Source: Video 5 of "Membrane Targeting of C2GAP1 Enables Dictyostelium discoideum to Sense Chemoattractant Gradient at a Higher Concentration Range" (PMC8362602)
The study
The authors study C2GAP1, a protein that switches off the small GTPase Ras, asking how it is targeted to the plasma membrane and what it does in chemotaxis. c2gapA- cells lack C2GAP1; wild type (WT) is the AX2 parent strain.

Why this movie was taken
To compare the migration of the two strains over a wide range of chemoattractant concentrations. Differentiated cells were loaded on one side of an EZ-TAXIScan chamber (4-μm) and cAMP on the other, giving a linear gradient across a 260 μm terrace. Left column WT, right column c2gapA-. Rows from top to bottom: no gradient, then cAMP sources of 0.1, 1, 10, 100, 1000, 10000 and 100000 nM. In each panel cAMP is zero at the top edge of the terrace and at the labelled source concentration at the bottom. There is no fluorescent marker. Methods give images every 15 s for 30 min at room temperature; the file has 60 frames, so its exact time span is unsure. No clock is printed.

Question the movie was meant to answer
How do cells of each strain move across the terrace at each source concentration, and does this differ between strains?

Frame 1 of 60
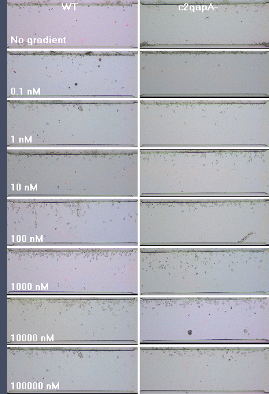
Differentiated Dictyostelium cells are at the start of a run up a cAMP gradient. In these cells, cAMP binds the receptor cAR1, and its G protein activates Ras at the plasma membrane. Ras signalling through PI3K and TORC2 then helps bias actin assembly into a leading front. RasGAPs such as C2GAP1 switch Ras off again, so the cell can adapt to the background level and still read the difference between its two ends. Each tenfold stronger source raises both steepness and mean concentration, so the series probes two limits: the weakest gradient a cell can detect and the receptor load at which it loses direction. Without C2GAP1, Ras should be harder to restrain, which could plausibly raise sensitivity but impair steering at high cAMP.

Most cells of both strains still line the cAMP-free loading edge, and the terrace is sparsely occupied. Some have already entered: WT cells at 100 nM extend in short files, perhaps early head-to-tail following, WT at 1000 nM form a shallow fringe, and mutants at 1000 nM are scattered deeper. In the mutant panel without a gradient, clumped material, probably cells, also lines the opposite edge. These unequal starts mean position alone is not yet evidence of chemotaxis. The WT panels labelled 1 and 100000 nM show the same clump and the same cells, so they are probably one recording and cannot count as two tests.

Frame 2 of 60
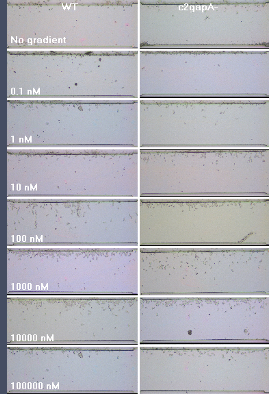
The cells have barely moved over this single frame step, and neither strain shows a collective advance up the cAMP gradient. A developed Dictyostelium cell typically crawls around 10 μm per minute in other work, so at 15 to 30 s per frame it would cover less than about one body length. A near-still front is therefore expected and is not a failure to respond. In the 1 nM mutant panel, some of the cells already on the terrace change outline and shift slightly, probably through pseudopod extension and retraction, but without a common direction. The few mutants on the terrace at 0.1 nM hold their places, and those at 10 nM keep almost the same arrangement.

Ras activation in response to cAMP takes only seconds in other studies, so signalling could already be polarised here, but without a marker only sustained displacement can show it. No difference between the strains can be drawn yet.

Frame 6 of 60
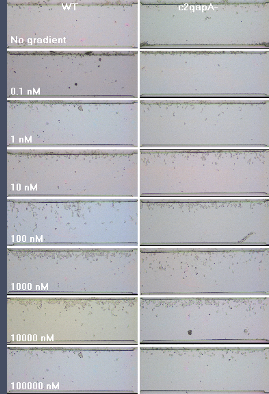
Cells are starting to leave the loading edge in the intermediate gradients. The clearest case is WT at 10 nM, where cells that mostly lined the edge now form a ragged fringe reaching one or two cell lengths toward the source, a plausible distance for one to two minutes of crawling. Mutants at 10 nM also push a little deeper. WT at 100 nM disperse across the upper terrace and their files loosen, so stable head-to-tail following is not supported. Probably cAR1-driven Ras activity is now biasing pseudopods toward cAMP, although movement away from a crowd could add to this.

With no gradient or at 0.1 nM, neither strain advances visibly. Mutants at 1000 nM move only about half a cell length, but most of those that can be followed already move toward the source, so their scattered arrangement is not by itself a sign of poor steering.

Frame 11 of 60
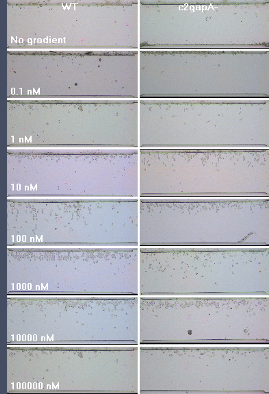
Cells of both strains are now moving steadily off the loading edge wherever the cAMP source is between 10 and 1000 nM. The WT fringe at 1000 nM thickens into a broad band and goes deeper, WT at 10 nM gain about another cell length, and mutants at 10 and 100 nM push their fringes in similarly. The advance is gradual, as expected from repeated pseudopod cycles, with probably more extensions toward cAMP than away.

Because cAMP starts near zero at the edge, a cell length there spans roughly 0.4 nM with the 10 nM source but about 40 nM with 1000 nM. Cells leaving the edge therefore face a strong relative difference, and any saturation of adaptation should show deeper in. At 10000 nM both strains hold a crowded upper band with little clear advance.

Without a gradient or at 0.1 nM, the crowds at the loading edge stay put, but the handful of isolated mutants on the no-gradient terrace crawl inward by about a cell length. Dispersal from the edge, or cAMP made by the cells themselves, can therefore carry some mutants inward without an added source. Mutants at 1000 nM have no sharp front but drift mostly toward the source; a strain difference is still unproven.

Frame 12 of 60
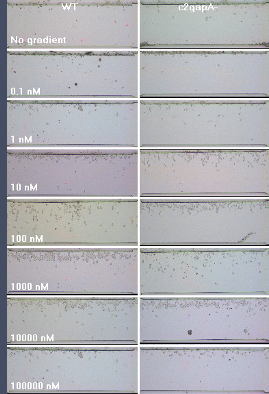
Over this one step, WT cells continue to advance slowly up the cAMP gradient. The WT band at 1000 nM shifts toward the source by less than about a cell length and keeps its width, and the foremost WT cells at 100 nM edge deeper by a similar amount. WT at 10 nM barely change. This fits directed crawling by individual cells, each probably reinforcing whichever pseudopods point up the gradient.

If the gradient is linear, the front of the 1000 nM WT band, about a quarter of the way across, sits near 250 nM cAMP. At any given depth the relative difference across a cell is the same for every source, so the rows differ mainly in receptor occupancy. WT cells therefore still seem to steer at substantial cAR1 occupancy, probably because adaptation restrains Ras.

Mutants show no new common advance beyond this scale. At 0.1 nM both strains stay crowded at the edge, and the few mutants on the no-gradient terrace hold their places over this step. One step cannot separate the strains.

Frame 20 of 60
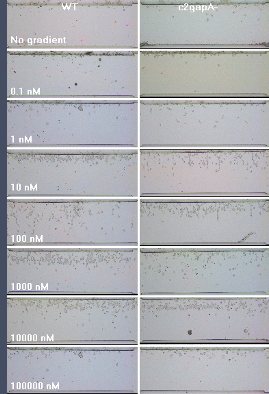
Cells are now showing the stronger sign of chemotaxis: whole groups shift up the gradient instead of just spreading. The WT band at 1000 nM moves about one to two cell lengths deeper and its rear thins away from the loading edge, which random dispersal from a crowd would not readily produce. At 10000 nM the mutant band also pulls clear of the edge, and WT cells there extend slightly deeper. Mutants at 1000 nM advance too: about nine in ten of those that can be followed move toward the source, by roughly 10 μm on average, while more cells leave the edge behind them. They look scattered because they started at different depths.

If the gradient is linear, the mutant band at 10000 nM is centred near 2 μM with its front near 3 μM, where most cAR1 should be occupied. Losing C2GAP1 has therefore not abolished directed movement there so far; other RasGAPs may be restraining Ras, or the gradient may still be forming.

The WT 10 nM fringe now repeats, cell for cell, the 1000 nM WT band of 14 frames earlier. The two panels are very probably one recording with different starting points, so at least one label is wrong. Mutants at 10 and 100 nM advance in ragged streams but started deeper, so this is not yet greater sensitivity. The crowds at 0.1 and 100000 nM barely move.

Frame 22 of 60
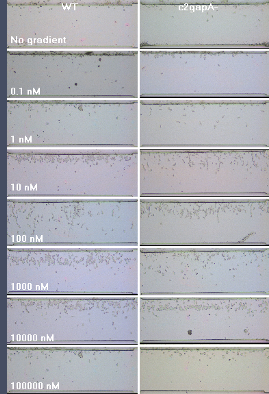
The cells continue the same slow, individual crawl, with no burst, reversal or new responding group. WT at 10000 nM show the most useful small shift: their band edges deeper by less than a cell length and its rear loosens slightly, so this row is now more like the mutant band beside it. WT at 1000 nM nearly hold their place, while mutants at 10 and 100 nM keep their ragged streams.

If the gradient is linear, the WT and mutant fronts at 10000 nM, both a quarter to a third of the way across, face roughly 2.5 to 3 μM cAMP. With a receptor affinity of a few hundred nM, cAR1 occupancy would differ by only about 1 to 2% between a cell's two ends. Continued advance would therefore require strong amplification of a small bias, probably through locally balanced Ras activation and inactivation. At this depth, loss of C2GAP1 has not produced an obvious defect. The lowest rows and 100000 nM remain essentially unchanged.

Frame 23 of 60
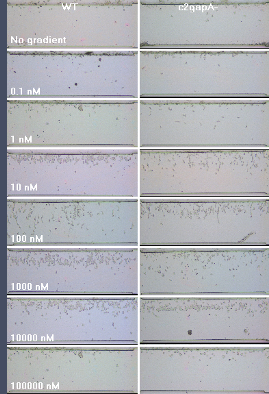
Neither strain makes a measurable collective advance over this single step. WT at 10 nM remain a fringe of about the same depth, with only small changes in outline and spacing inside it, which is consistent with pseudopods extending and retracting without net progress. The WT band at 1000 nM and the mutant streams at 10 and 100 nM also keep their positions.

If the gradient is linear, the 10 nM WT fringe reaches only about 2 nM cAMP, where roughly 1% of cAR1 would be occupied. With tens of thousands of receptors per cell, the two ends would differ by around a hundred bound receptors, so receptor noise could make steering here slow and irregular.

In the WT 0.1 and 1 nM panels, isolated objects on the terrace hold their exact places. Even unguided developed cells usually wander, so many of these are probably debris or immobile cells and say little about sensitivity. The strain comparison is unchanged.

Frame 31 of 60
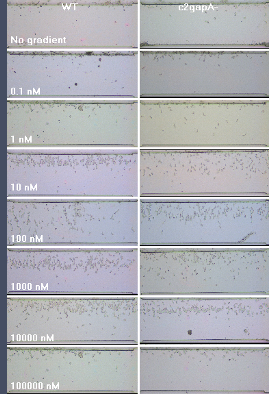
Mutants lacking C2GAP1 now show movement toward a source of only 1 nM. Cells already on the terrace crawl nearly 20 μm deeper on average, several elongated, and the foremost reach about two-thirds to three-quarters of the way across. If the gradient is linear, cAMP there is below 0.8 nM, and a cell's two ends would differ by perhaps ten occupied cAR1 receptors. Slower Ras inactivation could let such a small bias last long enough to guide pseudopods. With so few cells, wandering is still possible, though the isolated mutants without a gradient gain only about 5 μm with no common direction. In the WT 1 nM panel most cells stay near the edge, but a few isolated ones creep toward the source by about half a cell length to a cell length. That panel repeats the one labelled 100000 nM, so it cannot say which gradient they follow.

At 10 nM, the WT band leaves the edge, just as the matching 1000 nM band did 14 frames earlier. Mutants there loosen their streams into scattered cells, arguing against stable head-to-tail following. Mutants at 1000 nM send a fresh wave off the edge and gain about as much ground as WT. WT at 1000 nM and both strains at 10000 nM advance roughly another cell length, so mutant steering at 10000 nM still shows no clear failure.

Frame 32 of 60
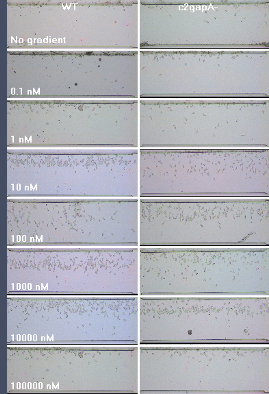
Cells make no measurable collective advance in this step. The WT band at 10 nM keeps its depth and spacing, and the WT band at 1000 nM and both bands at 10000 nM hold their positions. A few mutants at 10 nM alter their outlines or shift by less than a cell length, as expected from pseudopods being extended and withdrawn between net steps. The mutants deep in the 1 nM gradient hold roughly the same places, so this interval neither strengthens nor weakens the suggestion of higher sensitivity.

WT at 0.1 nM remain crowded at the loading edge. If the gradient is linear, the two ends of a cell there would differ by only about one bound cAR1, against a mid-terrace binding noise of perhaps three or four receptors. Such cells probably lack a usable directional signal unless they average over time. The objects fixed on that terrace still look like debris or immobile cells.

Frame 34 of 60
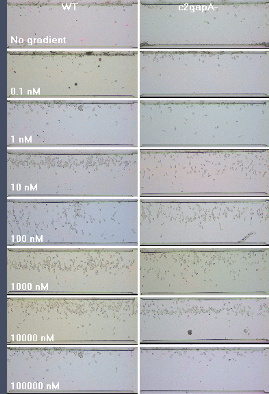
The WT band at 10 nM resumes a slow advance, shifting toward the source by perhaps half a cell length while its trailing side clears the loading edge slightly further and the band stays compact. Mutants at 10 nM also creep deeper, but as scattered individuals. Elsewhere the groups hold their positions to within about a cell length, and no row reverses.

The compact band is a reason for caution about my linear-gradient estimates. Developed Dictyostelium cells secrete phosphodiesterase, and in other work dense groups degrade attractant and steepen the gradient around themselves. Such degradation, or cells relaying their own cAMP, could probably alter what a crowded band senses compared with loosely spread mutants, most of all if the source is weak. Because this WT band is the same one shown at 1000 nM, however, its compactness cannot be tied to a 10 nM source. The deeper mutant spread at 10 nM may therefore partly reflect local density and starting position, not only slower Ras inactivation.

The WT 1 nM and 100000 nM panels still match cell for cell.

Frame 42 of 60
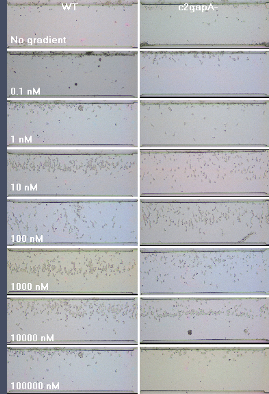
Cells of both strains continue steady chemotaxis. WT at 10 and 1000 nM each shift about one to two cell lengths toward the source, as one population seen at two stages should, with repeated pseudopod cycles staying biased by cAMP. The front labelled 1000 nM is now about halfway across, near 500 nM if that label and a linear gradient hold. Mutants at 1000 nM keep pace: nearly all that can be followed move toward the source, by about 15 μm, as in WT. Without C2GAP1 they form a broad cloud but do not lose direction.

At 10000 nM, mutants advance as a compact line. If the gradient is linear, the difference in receptor occupancy across a cell shrinks deeper in, so leaders may slow while followers catch up. This still shows no mutant failure.

Mutants at 10 and 100 nM go deeper. At 0.1 nM more mutants now stand off the loading edge, the foremost of the fringe about a quarter of the way across, while WT stay packed there. This fringe fits heightened Ras responsiveness without C2GAP1, but the few mutants on the no-gradient terrace also crawl about a cell length inward, so dispersal from the edge could produce it too.

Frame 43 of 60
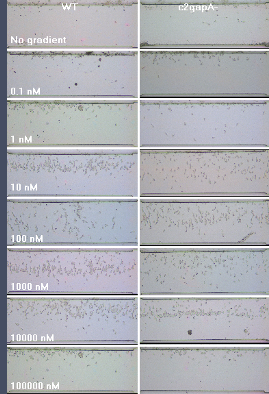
The cells make no collective advance in this step, and no strain changes its ranking. Mutants at 0.1 nM keep their shallow fringe almost cell for cell. At 1 nM the foremost mutants alter their outlines and several shift toward the source by a fraction of a cell length, as expected within a single pseudopod cycle.

These leaders now lie about 80 to 90% of the way across, against two-thirds to three-quarters at frame 31, so their slow drift toward cAMP has persisted, which favours guidance over aimless wandering. Most 1 nM mutants nevertheless still line the loading edge. If the gradient is linear, the difference in bound cAR1 across a cell is nearly the same there as deeper in, with less binding noise, so a uniformly more sensitive population should be leaving. Probably only a subset responds, because development varies between cells or because crowding or phosphodiesterase blunts the cue at the edge. My sensitivity argument for this row therefore rests on few cells.

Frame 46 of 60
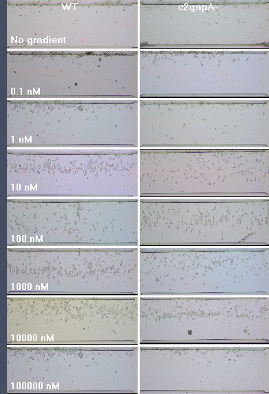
Mutants lacking C2GAP1 keep drifting toward the 1 nM cAMP source. About two-thirds of the isolated cells on that terrace move toward it, on average by roughly half a cell length, and the foremost comes close to the source edge. Aimless wanderers should turn back as often as they advance, so this continued bias supports guidance better than the leaders' depth alone, and slower Ras inactivation probably lets weak receptor signals persist. The evidence is limited, because isolated mutants on the no-gradient terrace have also worked their way inward earlier in the run, without an added source. Here those cells show no common direction. A flow in the chamber is unlikely to carry crawling cells, since immobile debris stays in place.

The mutants at the 1 nM loading edge still do not follow, so the response remains confined to a subset. At 0.1 nM the mutant fringe barely changes, which leaves guidance there unproven. WT at 10 and 1000 nM and mutants at 10000 nM gain less than a cell length as bands, and most cells of both strains remain near the edge at 100000 nM.

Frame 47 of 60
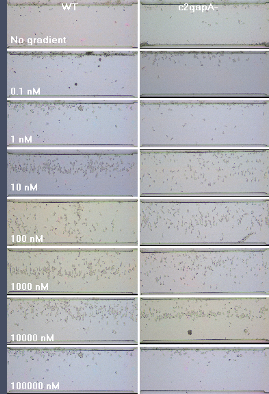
Neither strain makes a clear collective advance in this single step. The WT 10 nM band keeps its depth and internal pattern, with only small shifts among the cells at its leading side. The WT 1000 nM band and both 10000 nM groups also hold their positions. The WT 10 nM front has covered roughly 100 μm since the start, averaging only about 2 μm per frame, so a near-still step is what steady crawling should produce and does not mean the cells have lost the gradient.

Several isolated objects ahead of the 10 nM band stay fixed, so they are probably immobile cells or debris rather than especially sensitive WT leaders. The mutants deep in the 1 nM gradient keep nearly the same arrangement, so this interval adds nothing to the case for guidance. WT at 0.1 nM remain packed at the loading edge, still without a detectable response.

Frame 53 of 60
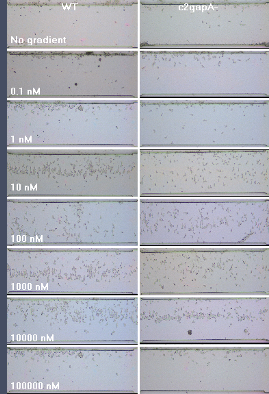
Cells of both strains keep crawling up the gradient at an unchanged, gentle pace. The WT bands at 10 and 1000 nM each shift toward the source by about a cell length or slightly more over these six frames, close to the 10 nM band's earlier average of about 2 μm per frame. Their equal pace is no test of how speed depends on cAMP, because they are the same cells at two stages. The better comparison is between strains: mutants at 10, 100 and 1000 nM also gain about 12 μm, as WT do at 1000 nM, so losing C2GAP1 probably leaves the actin and myosin machinery for crawling largely intact.

The 10000 nM mutant line gains up to about a cell length and stays coherent, while WT remain more dispersed. If the gradient is linear, mutants there now face around 4 μM, with under 1% difference in occupied cAR1 across a cell, so steering without C2GAP1 still has not failed.

The deep 1 nM mutants shift individually and only slowly. The cells of the 0.1 nM mutant fringe that can be followed all move inward, by almost a cell length, while WT there remain packed at the edge. Isolated mutants without a gradient gain slightly more, however, so inward movement alone does not prove detection of 0.1 nM. Neither strain advances clearly at 100000 nM.

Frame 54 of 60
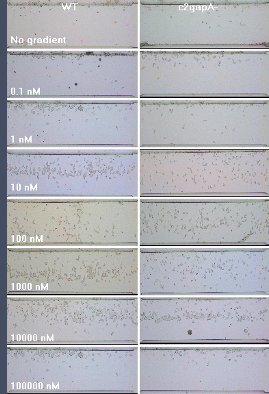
Neither strain advances collectively in this step. WT cells at 10 and 1000 nM keep their bands at the same depth, with only small changes in outline and spacing, as expected when pseudopods extend and retract between net steps. WT at 100 nM are the most loosely arranged: individual cells shift by a fraction of a cell length, several stay elongated along the gradient, and the foremost already lie close to the source edge. They probably remain polarised, although one step cannot show it.

Because the WT 10 and 1000 nM panels show one population at two stages, the 100 and 10000 nM rows give the safest comparison of WT with mutants. At 100 nM the main bodies of both strains have reached the middle of the terrace, WT somewhat deeper after their head start, which suggests that Ras is restrained well enough for steering even without C2GAP1.

Mutants at 10000 nM hold their line, and the low-cAMP and 100000 nM rows do not visibly change, so the strain comparison stands.

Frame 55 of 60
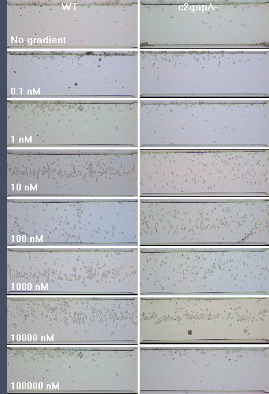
Neither strain advances measurably in this step, as expected when each cell gains only a fraction of its length between frames. In the WT 100 nM gradient, individual cells change outline and shift slightly. A short file aligned with the gradient persists among them, and its cells could be following one another's secreted cAMP or simply sharing the same external cue. The mutant 10000 nM line stays coherent, so cells without C2GAP1 still show no loss of direction there, and mutants at 0.1 and 1 nM hold their places.

The WT 10 and 1000 nM bands again share the same sequence of clusters and gaps, with the 1000 nM band 14 frames ahead. Independent populations would not reproduce each other cell by cell, so WT steering at high receptor occupancy and the WT response at 10 nM cannot both be read from these panels; one of the two source labels does not apply.

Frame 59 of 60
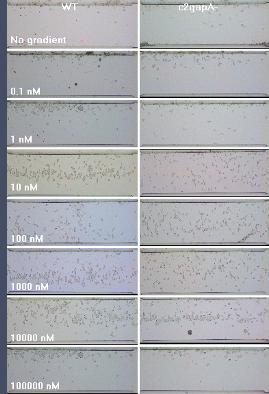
Cells of both strains keep climbing at the same gentle pace, with no collective reversal in the strong gradients. Over four frames the WT bands at 10 and 1000 nM each gain about half to one cell length, and the 1000 nM band loosens slightly, probably because individual speeds differ. Mutants at 1000 nM gain as much, almost all toward the source. The mutant line at 10000 nM shifts similarly and remains coherent. If the gradient is linear, the body of that line is steering near 4 to 4.5 μM.

That makes the stalled mutants at 100000 nM informative: about one cell length inside the edge they would face a similar cAMP level, with a larger difference across each cell. Receptor occupancy there cannot alone explain the stall, so real cAMP at the edge may be higher than linear, or those cells may be desensitised or less competent.

The 0.1 nM mutant fringe still creeps inward, all of its trackable cells moving the same way by about half a cell length, whereas mutants without a gradient now show no net advance. The few deep at 1 nM add no clear shared advance. Greater mutant sensitivity therefore remains plausible but unproven, and the repeated WT panels still limit the comparison.

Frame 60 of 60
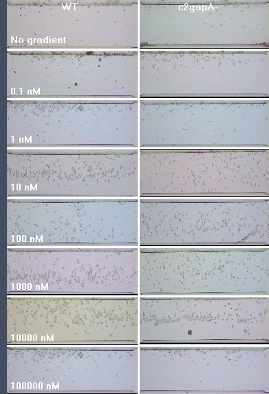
Neither strain makes a measurable advance in this last step. The WT 10 nM band keeps its clusters and depth with only slight shifts of single cells, the mutant line at 10000 nM stays coherent, and most WT at 0.1 nM remain packed at the loading edge, with only a few just beyond it. This is what slow crawling by repeated pseudopod cycles should look like over one frame.

Over the whole run, cells without C2GAP1 clearly can climb a gradient from 10 to 10000 nM, and at about the same pace as WT where the two can be compared, so other RasGAPs or downstream feedback probably restrain Ras enough for steering. Their fringe at 0.1 nM, now reaching about a third of the way across, and the few cells that crossed the 1 nM terrace hint that weak signals persist longer when Ras is switched off less efficiently. Against this, isolated mutants without a gradient also worked their way inward, some to about the middle of the terrace, so part of the movement in weak gradients may be unguided or driven by cAMP from the cells themselves.

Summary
Developed Dictyostelium cells read cAMP through cAR1, which activates Ras and biases where actin pushes out pseudopods. RasGAPs such as C2GAP1 switch Ras off, helping cells adapt to the mean cAMP level and respond to the difference between their ends. Most cells start at the cAMP-free edge (frame 1, time zero). By frame 20, about 5 min at 15 s per frame or 10 min if the file spans 30 min, both strains move toward sources of 10 to 10000 nM, mutants at 1000 nM as a scattered cloud. By frames 34 to 47, WT bands and the mutant 10000 nM line have left the edge, and mutants at 10 and 100 nM have spread deep. Cells in the stronger gradients gain about 1 to 2.5 μm per frame in both strains. By frame 60 (15 or 30 min), mutants at 0.1 nM form a fringe reaching about a third of the way across while WT there remain mostly packed at the edge. Mutants largely stall at 100000 nM. Ras activity was not imaged, so its role here is inferred.

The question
The movie answers this partly. Both strains climb toward intermediate sources (frames 20, 34, 47, 60), so C2GAP1 is not required for directed movement there. At 1000 nM about nine in ten tracked mutants move toward the source, as in WT, and at 10000 nM mutants advance as fast as WT, so no mutant defect appears. Mutants seem to respond to weaker cAMP: their 0.1 nM fringe grows from about frame 31, and a few cross the 1 nM terrace (frames 23 to 47), some at about 5 μm per frame. This agrees with other work that places the working range of these mutants about tenfold lower than WT, roughly 0.1 to 1000 nM against 1 to 10000 nM (PMC9630474), although the upper limit of that range is not evident here. Two things prevent a firm threshold. Isolated mutants without a gradient also crawl inward, to mid-terrace. And WT panels repeat: 1 and 100000 nM show the same cells throughout, and 10 nM is the 1000 nM recording delayed by 14 frames, so the WT responses at those four labels are really two.

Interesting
First, mutants at 10000 nM travel as a narrow line, whereas WT spread out (frames 34 to 60), at similar average speed. Leaders may slow as receptor occupancy saturates, or the group may degrade cAMP and steepen its own gradient. I am confident of the pattern but not the cause. Vary cell density, or use the non-degradable analogue Sp-cAMPS.

Second, mutants leave the edge at 0.1 nM, yet most edge mutants at 1 nM stay. Sensitivity may vary with development, or the fringe may be unguided wandering, since mutants without a gradient also move inward. Confidence is low. Track cells with uniform cAMP controls and image a Ras-activity probe alongside a cAR1 developmental reporter.

Third, mutants stall near the edge at 100000 nM but advance at 10000 nM, although a linear gradient predicts overlapping local cAMP. Early exposure may desensitise them, or real cAMP may be higher. The stall is fairly clear, the cause is not. Measure the gradient with a dye and switch sources mid-run.

